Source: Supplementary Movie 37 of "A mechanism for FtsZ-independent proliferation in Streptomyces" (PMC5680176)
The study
The authors delete ftsZ in this filamentous, mycelium-forming bacterium and use time-lapse microscopy in microfluidic devices to compare wild type and mutant as they grow, are damaged and resume growth.

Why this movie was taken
It belongs to a set (probably Movies 36-40) following cells that carry a DivIVA-mCherry fusion; DivIVA is a protein needed for hyphal growth. Cells were loaded into a CellASIC ONIX microfluidic chamber with flowing TSB medium at 32 °C: mechanically made fragments for the ΔftsZ mutant, spores for the wild type. The text available does not say which strain this movie shows; the ΔftsZ mutant is possible but unconfirmed. Red is presumably DivIVA-mCherry (500 ms exposure) and blue the transmitted-light image, in one merged panel. Images in the study were taken every 5-15 min; the interval here is not given and no clock is printed. A scale bar is drawn, but its length is not stated for this movie. No lysozyme treatment is indicated.

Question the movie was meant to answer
Where is DivIVA-mCherry in the cells, and how does its distribution relate to where and how they grow over time?

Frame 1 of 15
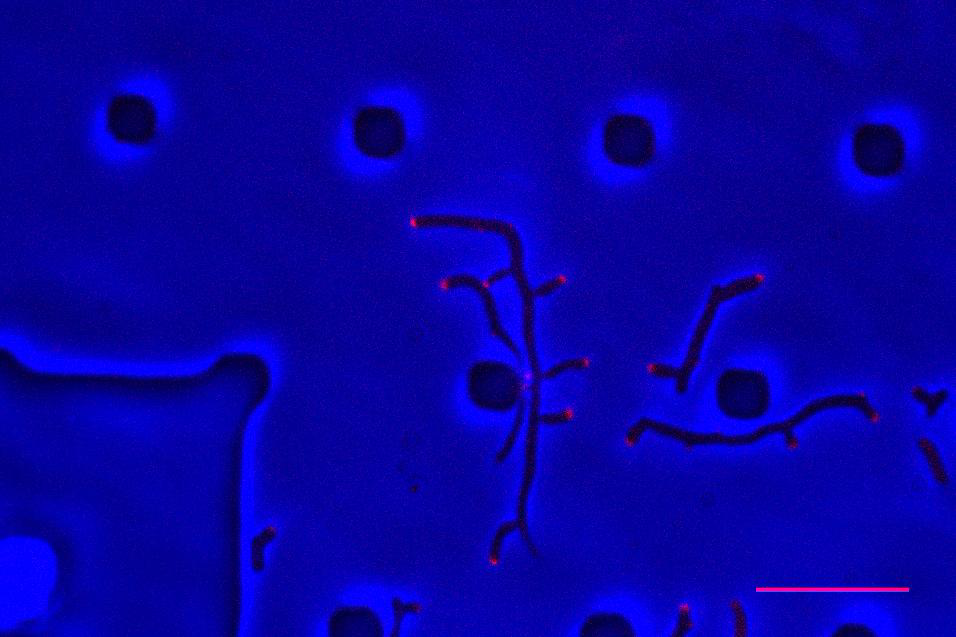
These Streptomyces hyphae are long bacterial filaments that extend at their tips, not along their sides. In other work, DivIVA gathers on the membrane at hyphal poles as part of a polarisome that directs new wall synthesis to the apex. Smaller DivIVA clusters can split off or form along the lateral wall and mark where a branch will emerge, so the fusion reports current and perhaps future growth sites. Without FtsZ, septa are lost but tip growth continues, because it depends on DivIVA rather than the division machinery. The movie will test whether growth follows DivIVA and whether new foci precede branches.

The mycelium already appears to be in polarised growth. DivIVA-mCherry is concentrated at the ends of the large hypha's upper arm and its short side branches, while the older trunk is mostly dim. A lower hypha carries a focus on a small lateral bump, probably a young branch. Some ends, including the trunk's thin lower end and a neighbouring tapering piece, lack a clear focus; they may be broken or inactive. The short, irregular pieces and the absence of obvious spores fit mechanically made fragments, and so ΔftsZ, but do not prove the strain. Growth itself cannot be judged from one frame.

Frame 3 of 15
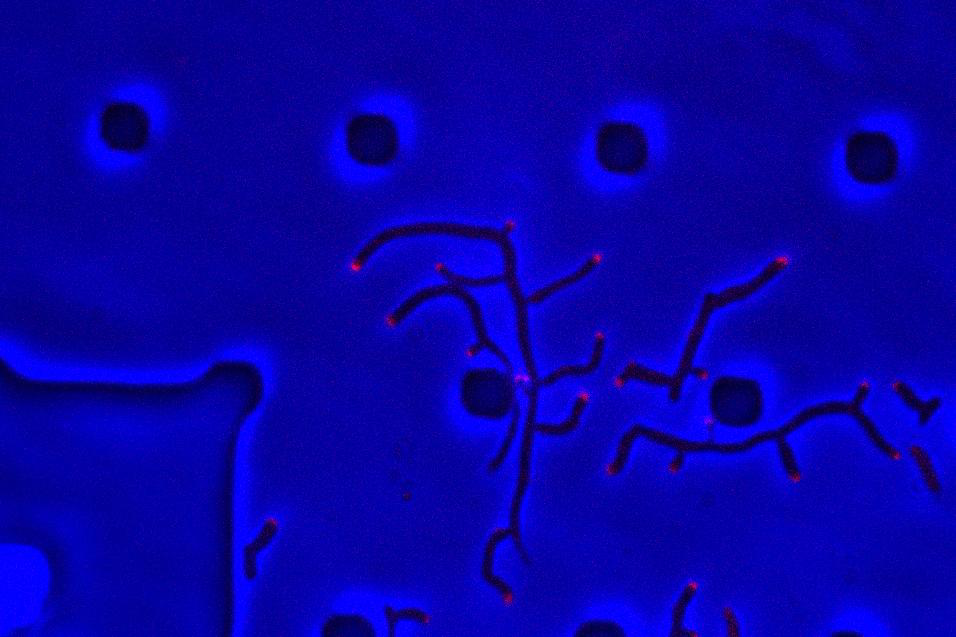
The hyphae are growing by tip extension, and new branches emerge where DivIVA-mCherry has gathered. The upper arm lengthens by roughly 0.4 of the scale bar over two intervals with its focus still at the apex, and the side branches extend and curve behind theirs. Branch bases keep nearly the same spacing along the trunk, so the older wall is not measurably elongating. DivIVA is probably travelling with the apex, recruiting wall synthesis there.

Some foci clearly come first. A weak spot at the bend of the upper arm becomes a short branch with a DivIVA tip, and a focus near one end of the lower hypha becomes a side branch. In other work, such foci often split from the tip cluster; here their origin is not resolved. DivIVA seems to favour the outside of bends, perhaps because it binds curved membrane.

The trunk's thin lower end and the tapering piece, both without a focus, do not lengthen, supporting their being inactive. The lower hypha's lateral bump was indeed a young branch.

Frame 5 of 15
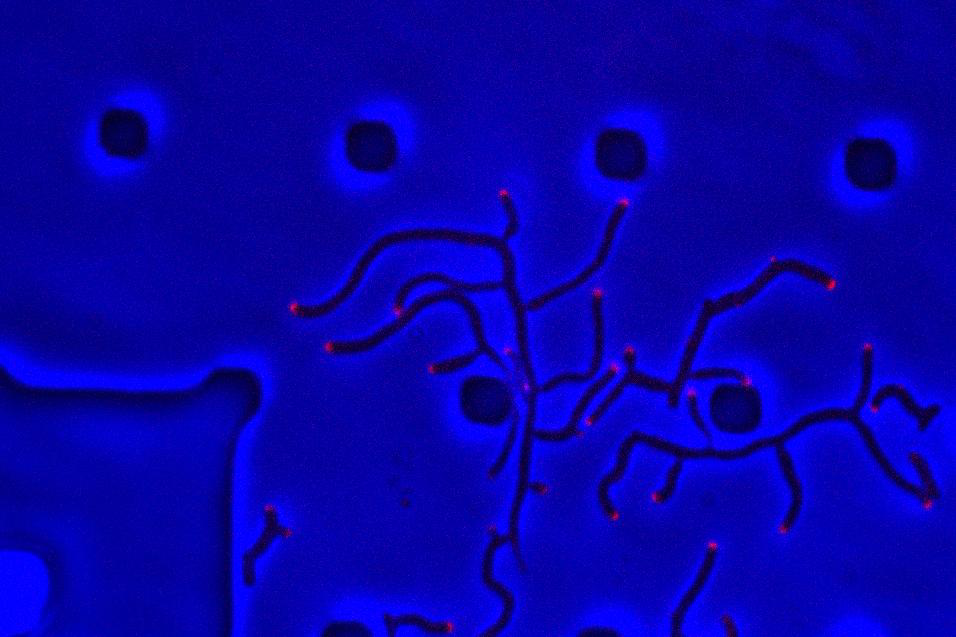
The mycelium is multiplying its growing tips by leaving DivIVA behind as apices advance. The clearest case is the angular fragment above the lower hypha: its tip turns and grows on, while a small second focus appears on the outer side of the new bend, close to where the apex was two frames ago. This fits the tip-cluster splitting known from S. coelicolor [PMC3297577], although the frames are too far apart to exclude fresh assembly there. Similar outer-bend foci appear on the trunk's lower right-hand side branch and on the hooked branch at its base, supporting a curvature preference.

Earlier foci are being cashed in. The spot at the fragment's left shoulder has become a short branch, and on the lower trunk a lateral focus precedes a stub by one frame. Where the trunk passes the pillar, two neighbouring DivIVA foci part: one stays put, while the other moves off along the gap, probably at the tip of a new branch. Even old wall can therefore reactivate.

The youngest branch on the upper arm's bend extends about half as far as the arm itself, perhaps because its DivIVA cluster is still enlarging. The trunk's thin end and the tapering piece do not lengthen.

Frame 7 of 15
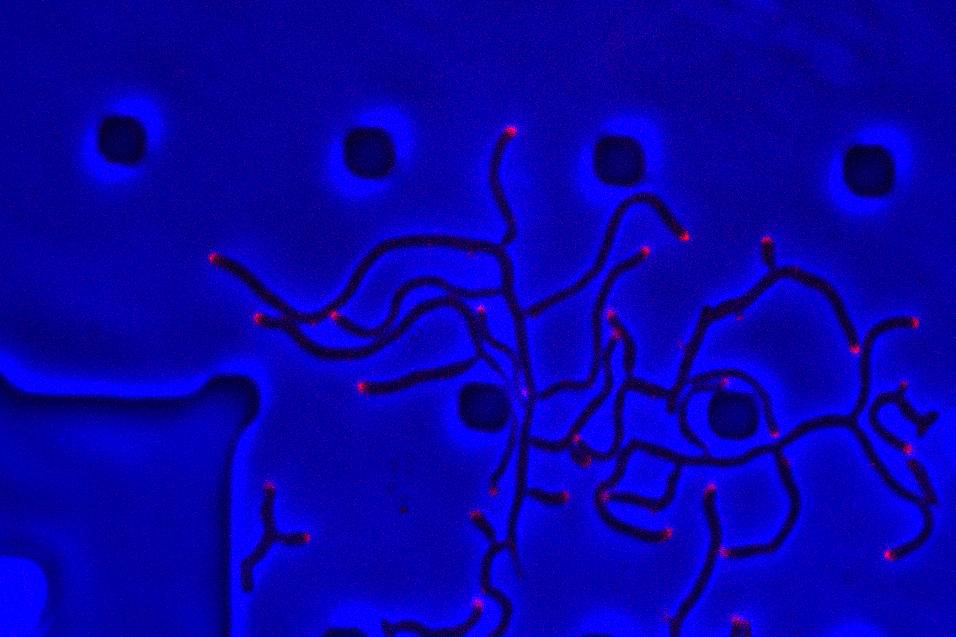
The mycelium is turning more DivIVA clusters into growing branches, and an end I had called inactive is waking up. The angular fragment's outer-bend focus was followed by a stub, now a short branch tipped with DivIVA-mCherry; the similar foci on the trunk's lower right-hand branch and on the hooked branch at its base have also given branches. A clear DivIVA focus now marks the tapering piece's lower end, with slight elongation at most, so that end was dormant, not permanently inactive. The trunk's thin end remains static and unmarked.

Of the paired foci on the mid-trunk, the one that moved off now clearly tips a new branch rising beside the trunk. Its partner stays bright and in place without a visible branch, so recruitment does not guarantee prompt outgrowth.

Established tips have sped up: the upper arm covers about 0.64 of the scale bar in these two intervals, against 0.43 in the first two, and other tips accelerate too. The young branch on its bend gains faster still, reaching about three-quarters of the arm's advance, consistent with a maturing tip.

Where the fragment's downward branch meets the trunk's lower right-hand branch, its apparent tip stays put while its shaft bows outward. Probably the blocked apex keeps inserting wall and buckles the hypha, although overlap makes that tip hard to follow.

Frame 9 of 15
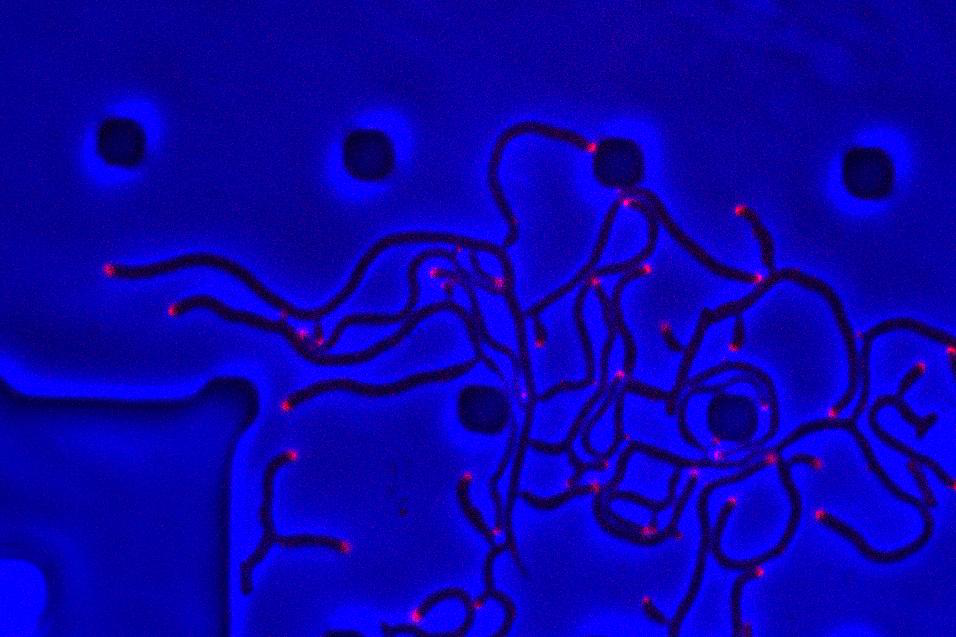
The mycelium keeps converting lateral DivIVA into new apices, so tip number rises while individual tips advance steadily. On the angular fragment, two faint DivIVA-mCherry spots have become short branches pointing to opposite sides, each with DivIVA at its end; a stub near the base of the trunk's long right-hand branch has also appeared. The branch on the upper arm's bend now advances about 80% as far as the arm, still consistent with a maturing tip.

The tapering piece's lower end now clearly elongates behind its focus, confirming reactivation. The trunk's unmarked thin end stays static.

The fragment's downward branch was not lastingly blocked, as I suggested: its DivIVA-tipped end turned and ran back along the neighbouring branch, forming a hairpin. Contact probably redirects insertion without dismantling the polarisome. The mid-trunk spot remains without visible outgrowth, but a crossing hypha makes its owner uncertain, weakening it as a case of delayed branching.

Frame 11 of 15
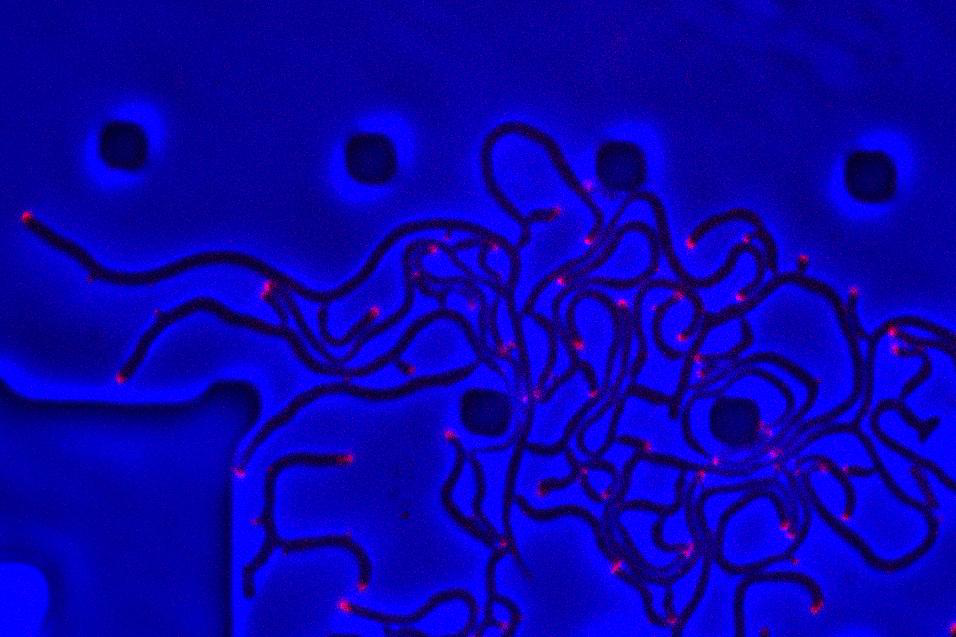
The mycelium keeps seeding new apices as existing ones advance, and turning tips show where the seeds arise. Both leftmost tips change direction, and each leaves a weak DivIVA-mCherry focus on the outer bend, close to its previous apex. Such foci probably split from the tip cluster. The outer-bend bias could therefore partly reflect where the apex had been, weakening my argument for curvature sensing alone.

Contact with obstacles has two outcomes. The looping hypha beside the trunk's top reaches a chamber pillar, turns and grows away with DivIVA at its tip, while another focus stays beside the pillar. The tapering piece's tip instead runs into the junction at the trunk's base and gains almost nothing in the second interval; a DivIVA focus remains there, so the cluster can apparently persist without visible extension.

At that loop's base, a new focus became a short branch within two frames; a focus on the angular fragment likewise produced a stub one frame after appearing. The branch on the upper arm's bend now advances over 90% as far as the arm, nearing mature speed. The mid-trunk spot shows no clear outgrowth, and the trunk's unmarked thin end remains static.

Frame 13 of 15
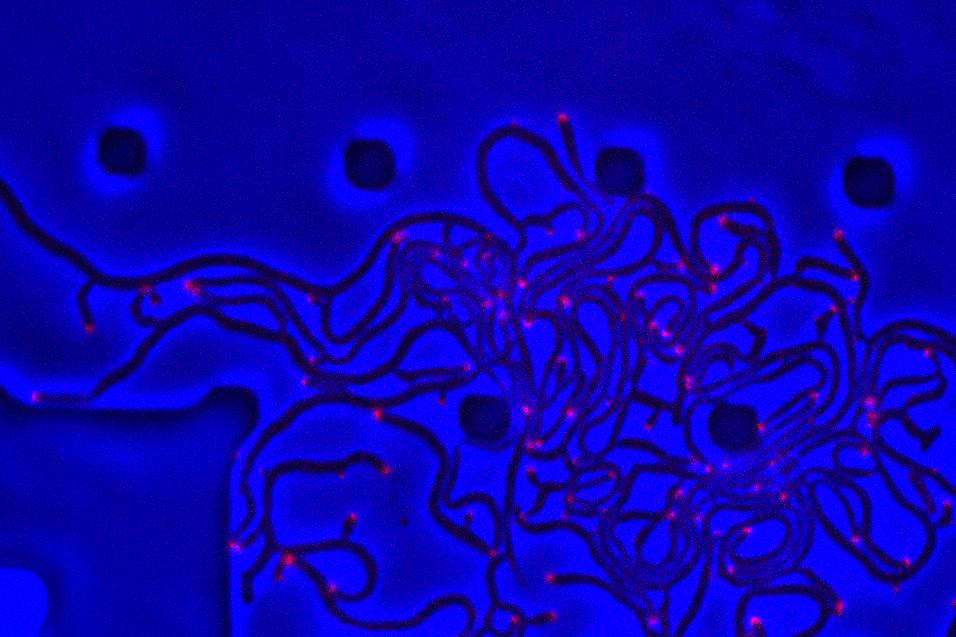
The mycelium is turning the DivIVA its tips left behind into new apices. Both weak outer-bend foci from the last note have produced branches: the one on the upper arm becomes a stub one frame later, then a longer branch with DivIVA-mCherry at its tip. The other gives a short branch that curls where it meets the upper arm. The focus left beside the pillar likewise sends out a branch that grows away from the loop. These deposits therefore mark working growth sites, probably able to recruit wall synthesis soon after separating from the tip.

The lower of the leftmost tips reaches the chamber wall, turns and runs along it at its earlier speed, so its growth machinery survives the contact. Not every tip gets past an obstacle: where two tips ran up against the angular fragment's thick body, bright DivIVA persists with little visible advance, and the focus at the trunk-base junction also lingers.

On the angular fragment's left arm, old wall gains a faint focus, then a DivIVA-tipped stub.

The upper arm's apex has left the field, ending my speed comparison. The trunk's unmarked thin end remains static.

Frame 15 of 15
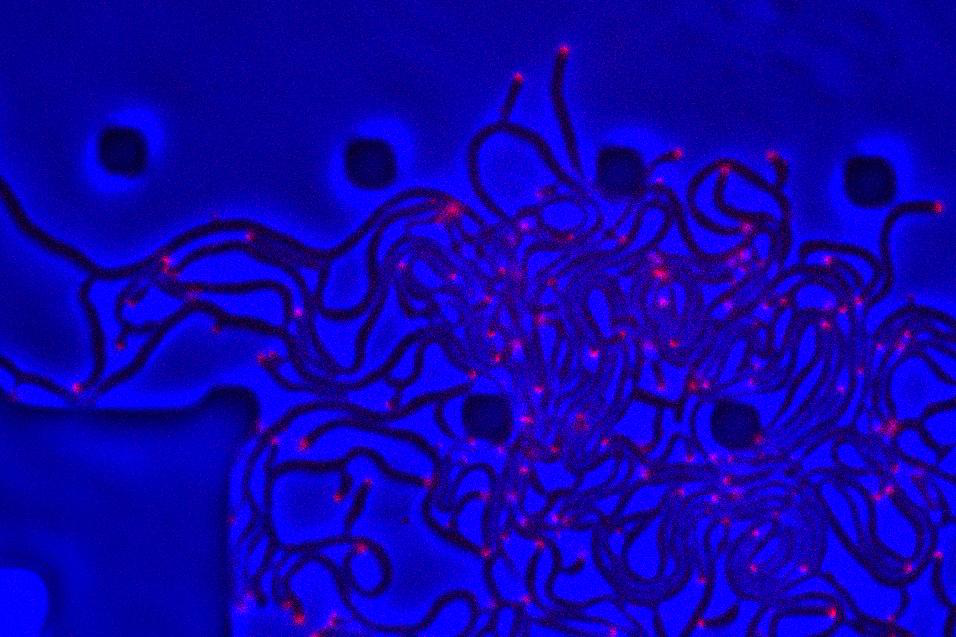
The mycelium ends the movie adding length mainly by adding tips: free apices advance steadily, and lateral DivIVA-mCherry foci keep founding new ones. On the outer side of the loop beside the pillar, a weak focus became a stub, then a straight branch that advanced about 1.7 times as far in the second interval as in the first. The older branch beside it advanced almost equally in both. A young polarisome probably needs time to gather enough DivIVA and wall-synthesis machinery for full speed.

Below the left group of hyphae, an outer-bend focus likewise became a stub and then a DivIVA-tipped branch. Paired foci nearby are not a splitting tip: each of the two sits at the end of its own process, a short new branch meeting another hypha's apex. Adjacent foci in this crowd therefore cannot be read as splitting clusters. Tips meeting other hyphae often turn and run alongside them, coiling the crowded centre, but foci pressed against the angular fragment's body and at the trunk-base junction hardly move.

DivIVA therefore marks current and many future growth sites, without guaranteeing extension. The trunk's thin end, still visible though faint last, never gains a focus or lengthens. Overlap hides the mid-trunk spot, and the strain remains unconfirmed.

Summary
Streptomyces hyphae extend at their tips. In other work, DivIVA organises wall synthesis there. In frame 1 the fragments already carry DivIVA-mCherry at most active ends. By frame 5 the upper arm has advanced by roughly one scale bar, with its focus still at the apex, while older branch bases keep similar spacing. Established tips speed up until about frames 7-8, then level off. New foci form behind tips, often on the outer side of bends, and along old wall. Many become DivIVA-tipped branches within one to a few frames, as in frames 5-7 and 11-13. Tips meeting pillars, walls or other hyphae often turn and keep growing (frames 7-15), but a few stall with DivIVA still in place. About two dozen clear foci at the start become roughly 150 by frame 15, in a coiled mycelium, so the network adds length largely by multiplying tips. The interval is not given. At the study's 5-15 min, 14 consecutive intervals would span about 1.2-3.5 h, but the frames may not be consecutive acquisitions.

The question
The movie answers clearly for location. DivIVA-mCherry sits at extending apices and in small lateral foci, and stays with tips as they advance (frames 1-11). It answers well for branching too: foci precede outgrowth on the angular fragment (frames 5-7), the leftmost hyphae (11-13) and the pillar loop (13-15). One of two mid-trunk foci also grows out (frames 3-7), while its partner shows no visible branch. The unmarked thin end of the trunk remains static through frame 14 and apparently to the end, whereas the tapering piece elongates after gaining a focus (7-9). The answer is partial for cause: correlation does not show that DivIVA drives growth, and stationary foci suggest it is not sufficient. Sparse frames do not resolve whether foci split from tips, as they do in S. coelicolor [PMC3297577], and late crowding hides many fates. The strain, and therefore FtsZ dependence, remains unconfirmed.

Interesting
1. Foci often remain on the outer side of a bend near the previous apex. A turning tip may shed part of its DivIVA cluster, or curved membrane may recruit it; both ideas have been proposed for Streptomyces [PMC3297577]. I am fairly sure of the pattern, but unsure of its cause. Imaging every minute in channels of defined curvature, with photoconvertible DivIVA, would separate the two.

2. Tips accelerate. The upper arm goes from about 0.2 to 0.34 of the scale bar per frame, and two trunk side branches about double. In S. coelicolor, established tips extend at roughly constant speed [PMC3297577], so this may be recovery after loading, or uneven frame intervals. Young branches gain on top of that: the one on the upper arm's bend rises from about half the arm's advance to over 90% by frame 11, perhaps because a new polarisome must accumulate DivIVA. I am moderately sure, from few branches. Focus intensity could be tracked against speed at known intervals, with DivIVA levels varied.

3. Some ends and tips stop. The tapering piece's end reactivates, while the trunk's thin end and the angular fragment's blunt end do not. Later, tips held against the fragment's body or at the trunk-base junction keep DivIVA without clear advance. Damage near a break could prevent recruitment, whereas a blocked tip may lack only room to extend. I am unsure, because damage is inferred and overlap could hide slow growth. Laser-cutting hyphae with membrane and viability dyes, and growing tips into dead-end channels, in both strains, would test this.

